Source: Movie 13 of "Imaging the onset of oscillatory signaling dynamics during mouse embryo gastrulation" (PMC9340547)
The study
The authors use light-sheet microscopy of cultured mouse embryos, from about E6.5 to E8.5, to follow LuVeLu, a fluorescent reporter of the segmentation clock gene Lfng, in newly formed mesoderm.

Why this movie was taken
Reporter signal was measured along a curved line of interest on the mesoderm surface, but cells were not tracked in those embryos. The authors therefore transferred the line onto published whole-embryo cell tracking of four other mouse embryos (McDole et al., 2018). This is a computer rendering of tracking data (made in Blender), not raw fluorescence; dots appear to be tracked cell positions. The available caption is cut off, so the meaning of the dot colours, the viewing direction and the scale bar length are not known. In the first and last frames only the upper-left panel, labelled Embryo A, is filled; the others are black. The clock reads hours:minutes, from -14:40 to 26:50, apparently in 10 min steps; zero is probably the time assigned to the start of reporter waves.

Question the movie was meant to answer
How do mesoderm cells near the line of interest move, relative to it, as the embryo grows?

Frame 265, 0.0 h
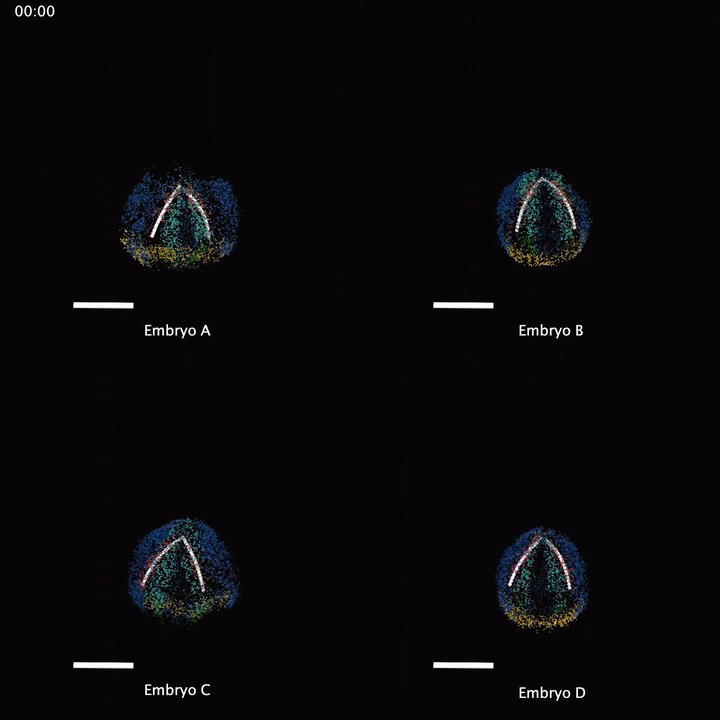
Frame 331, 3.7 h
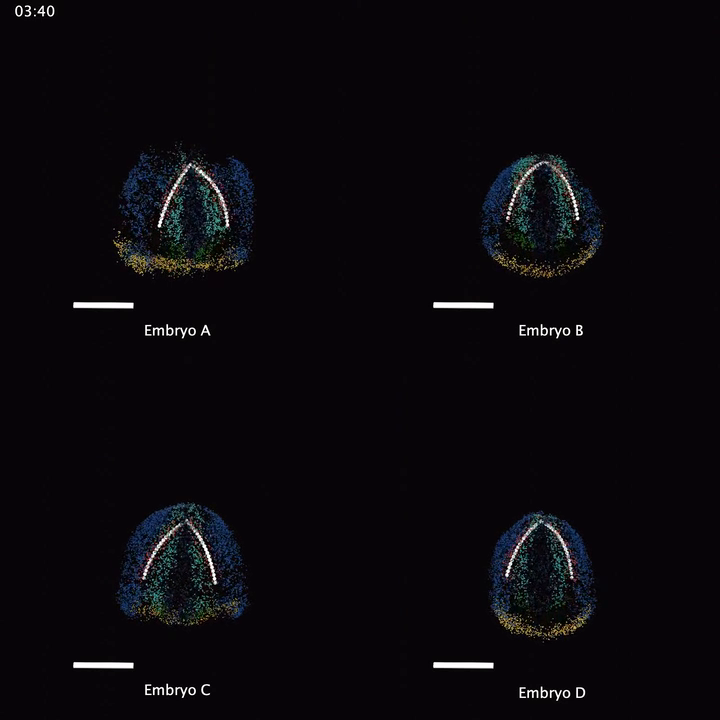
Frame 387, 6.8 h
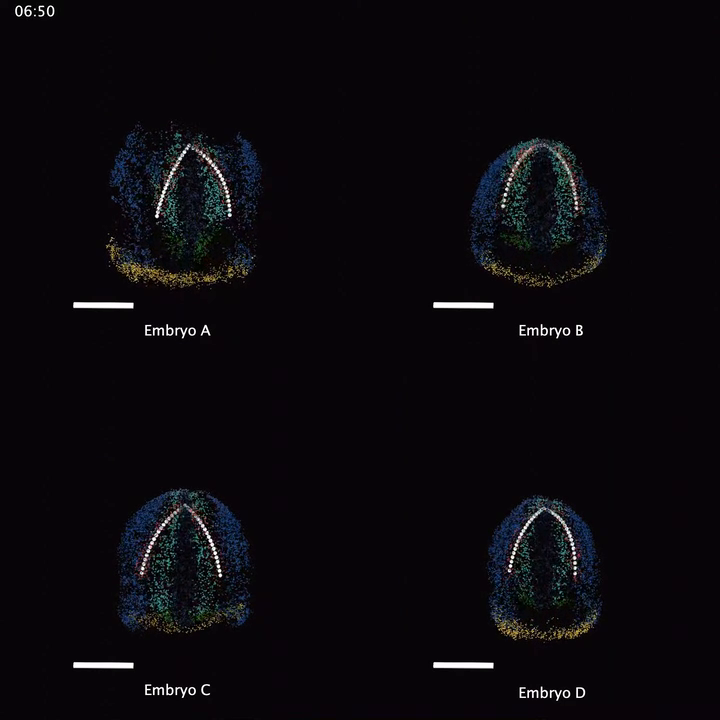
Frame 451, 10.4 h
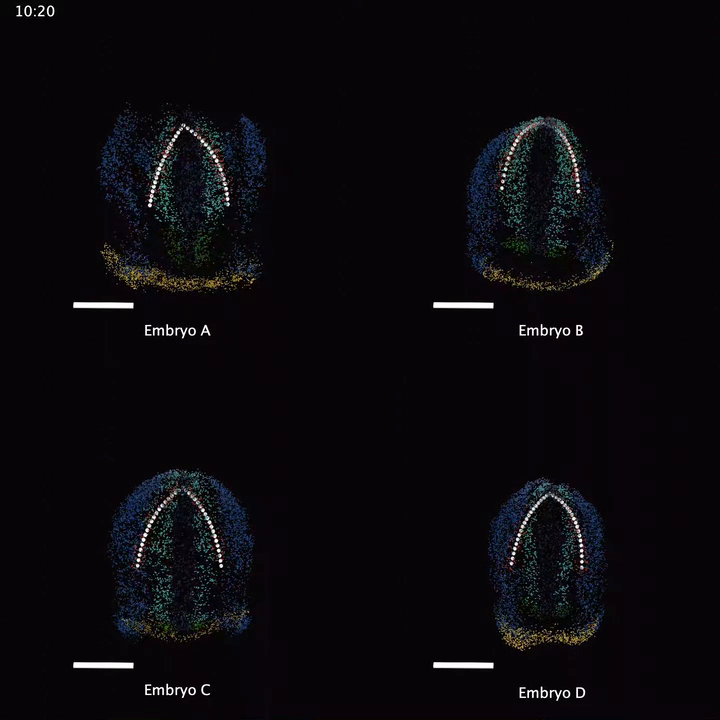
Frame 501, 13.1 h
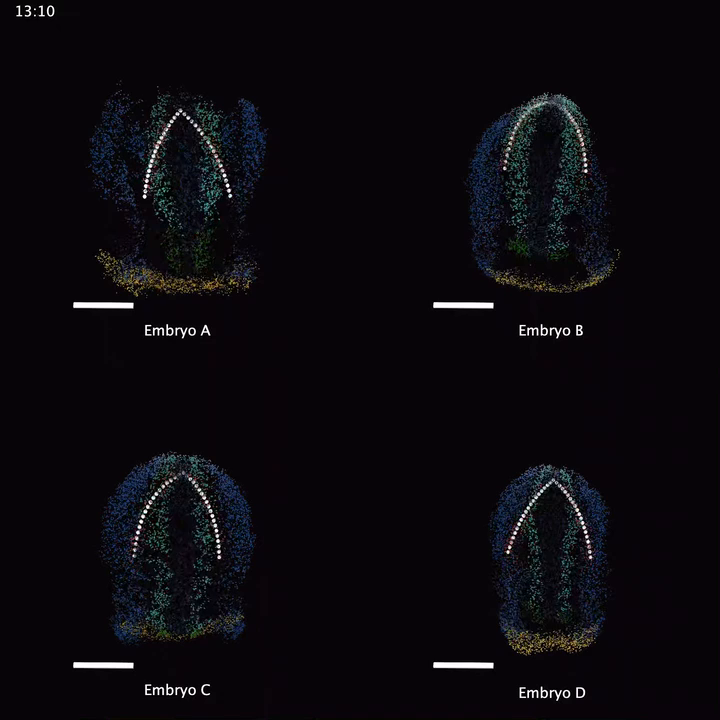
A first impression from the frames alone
Tissue leaves the anterior end of the line at rates differing about threefold or more between embryos. My notes estimate that tissue starting at the open ends lies beyond them by about a fifth of an arm's length in A, a third in D, half in C and two-thirds or more in B by 13.1 h, while tissue at the converging end keeps pace. The lines therefore do not behave as a material coordinate, and the mismatch grows anteriorly. Inference: a fixed line position is read from progressively younger tissue, which could bias apparent wave speed or period near the anterior end by an embryo-dependent amount.

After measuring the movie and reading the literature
Mesoderm outruns the measuring line, unevenly between embryos
In all four tracked mouse embryos, tissue at the far end of the line used to read clock waves ends up beyond that end after 13 hours, clearly most in one embryo, but by my rough estimate this would change the periods the authors measured earlier by only a few minutes.

As a mouse embryo gastrulates, new mesoderm moves distally and forward while the whole field lengthens. A line drawn over it may or may not travel with the cells beneath. The first reader proposed that tissue leaves the line's open end at very different rates in four tracked embryos.

Two decisive tests could not be run: projecting the original 3D tracks on the line, and simulating kymographs with and without flow. What follows is two-dimensional tracking of the rendering.

I followed patches of dots from the open ends for 13 h with the line masked. Known stretch was recovered with 2-4 px overshoot. My first pass made A's right arm lag; that was an end-detection error, now corrected. Tissue ends beyond the line in 8 of 8 arms: mean 0.19 of an arm in A, 0.34 in D, 0.41 in C and 0.89 in B. The reader's numbers and order hold. Part of B's value is tilt; an approximate correction gives 0.17 to 0.60, about 3.5-fold. Only B is clearly separate; A, C and D overlap, and at 6 h the excess in A and D is mostly within tracker bias. The claim that the converging end keeps pace fails in C and D, 4 of 8 arms.

The paper's own plots along the line, one per embryo, look the same by eye: tracks in B and C leave the plotted range earlier than in A and D. In the one reporter embryo with a line, tissue also passes both ends, and simulated waves did not move the tracker. Transfer between datasets is thus not the only cause.

The inference of harmful bias is weaker. The distal period was read along a path inside the moving boundary, only at 2-6 h. Points near that path drift distally in 5 of 8 arms and proximally in 3, on average +0.04 of an arm. With a phase slope read by eye from Fig. 5F and the corrected speeds, a 153 min period becomes 151-163 min, mean 157. The usual sign would steepen the ~20 min gradient, not create it. The authors say that frame matters and the effect is minor; this estimate agrees.

The likely account is ordinary: a hand-set coordinate on growing tissue, transferred to embryos of differing growth, stage and tilt. How much of the spread is biology is untested. Moving-frame effects on oscillation readings are known from zebrafish, and per-cell tracking avoids them. What remains unsaid in the paper is the size, sign and variation of the residual flow: a technical note, not a new phenomenon.

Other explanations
1. Projection tilt makes B look fast. FOR: B's beads are compressed near the apex, 3.4 vs 5.4 px. AGAINST: B still ~0.6 against 0.17-0.32 after an approximate correction, and fast in Fig. S9A. Explains roughly a third of B's fraction; sole cause 0.1.
2. Staging, registration or line-transfer differences. FOR: set manually or by estimate; A's arms differ (0.27, 0.12). AGAINST: Movie 12, with its own line, also shows outflow. Main cause of the between-embryo spread 0.4; not tested.
3. Tracking error. FOR: 2-4 px overshoot and the end-detection error I had to correct. AGAINST: excesses of 10-64 px at 13 h; A right (10 px) is the weakest. It could explain A and D at 6 h. As cause of the 13 h outflow overall: 0.03.
4. In Movie 12 the tracker follows waves rather than tissue. AGAINST: simulated waves gave at most 0.6 px drift. The simulation used fixed texture with a multiplicative wave, so cell-by-cell switching remains possible. 0.07.
5. The reader's consequence, that distal periods are materially biased. AGAINST: a few minutes in the window used, mostly conservative in sign. As a threat to the paper's gradient: 0.05.

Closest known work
Nearest: PMC9340547 (source, opened). Same tracks, same line, per-embryo plots and an argument that flow is minor. Left as new: only a number for the residual flow past the line end, its spread over four embryos, and a first-order sign and size for the bias.
PMC5497808 (opened): zebrafish theory of Doppler and dynamic-wavelength terms when the anterior end moves relative to the waves. Same principle and sign; differs in species, stage and a shortening tissue.
PMC11643631 (opened): zebrafish PSM cells tracked while flowing anteriorly and read per cell; same remedy, later stage.
PMC3704669 (opened): 3D tracking of mouse gastrula mesoderm; no line of interest.
PMC12170898 (opened): tracked mouse mesoderm; notes strong stage variation within litters, compatible with staging differences.
McDole 2018 was not found by the searches and was not read.

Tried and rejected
My earlier result that A's right arm lags (-0.09) and that A's arms have opposite signs: withdrawn, caused by a 7 px end-detection error in frame 265. A check had already given 1.08 for that arm, disagreeing with it. Automatic apex and bead detection in B: apex drifts sideways and one arm's bead count failed, so tilt correction uses a common line length and is approximate. White-pixel line length: rejected, beads overlap early. One bad end detection in A (frame 415) not used. 'Every fixed position samples progressively younger tissue': rejected as general, since mid-arm points fall behind the line in 6 of 8 arms by 13 h. Late period bias as evidence against the paper: rejected, periods were taken only at 2-6 h. Not run: 3D projection of cells on the line and a simulated reporter kymograph with and without flow; the data are not in the movie.

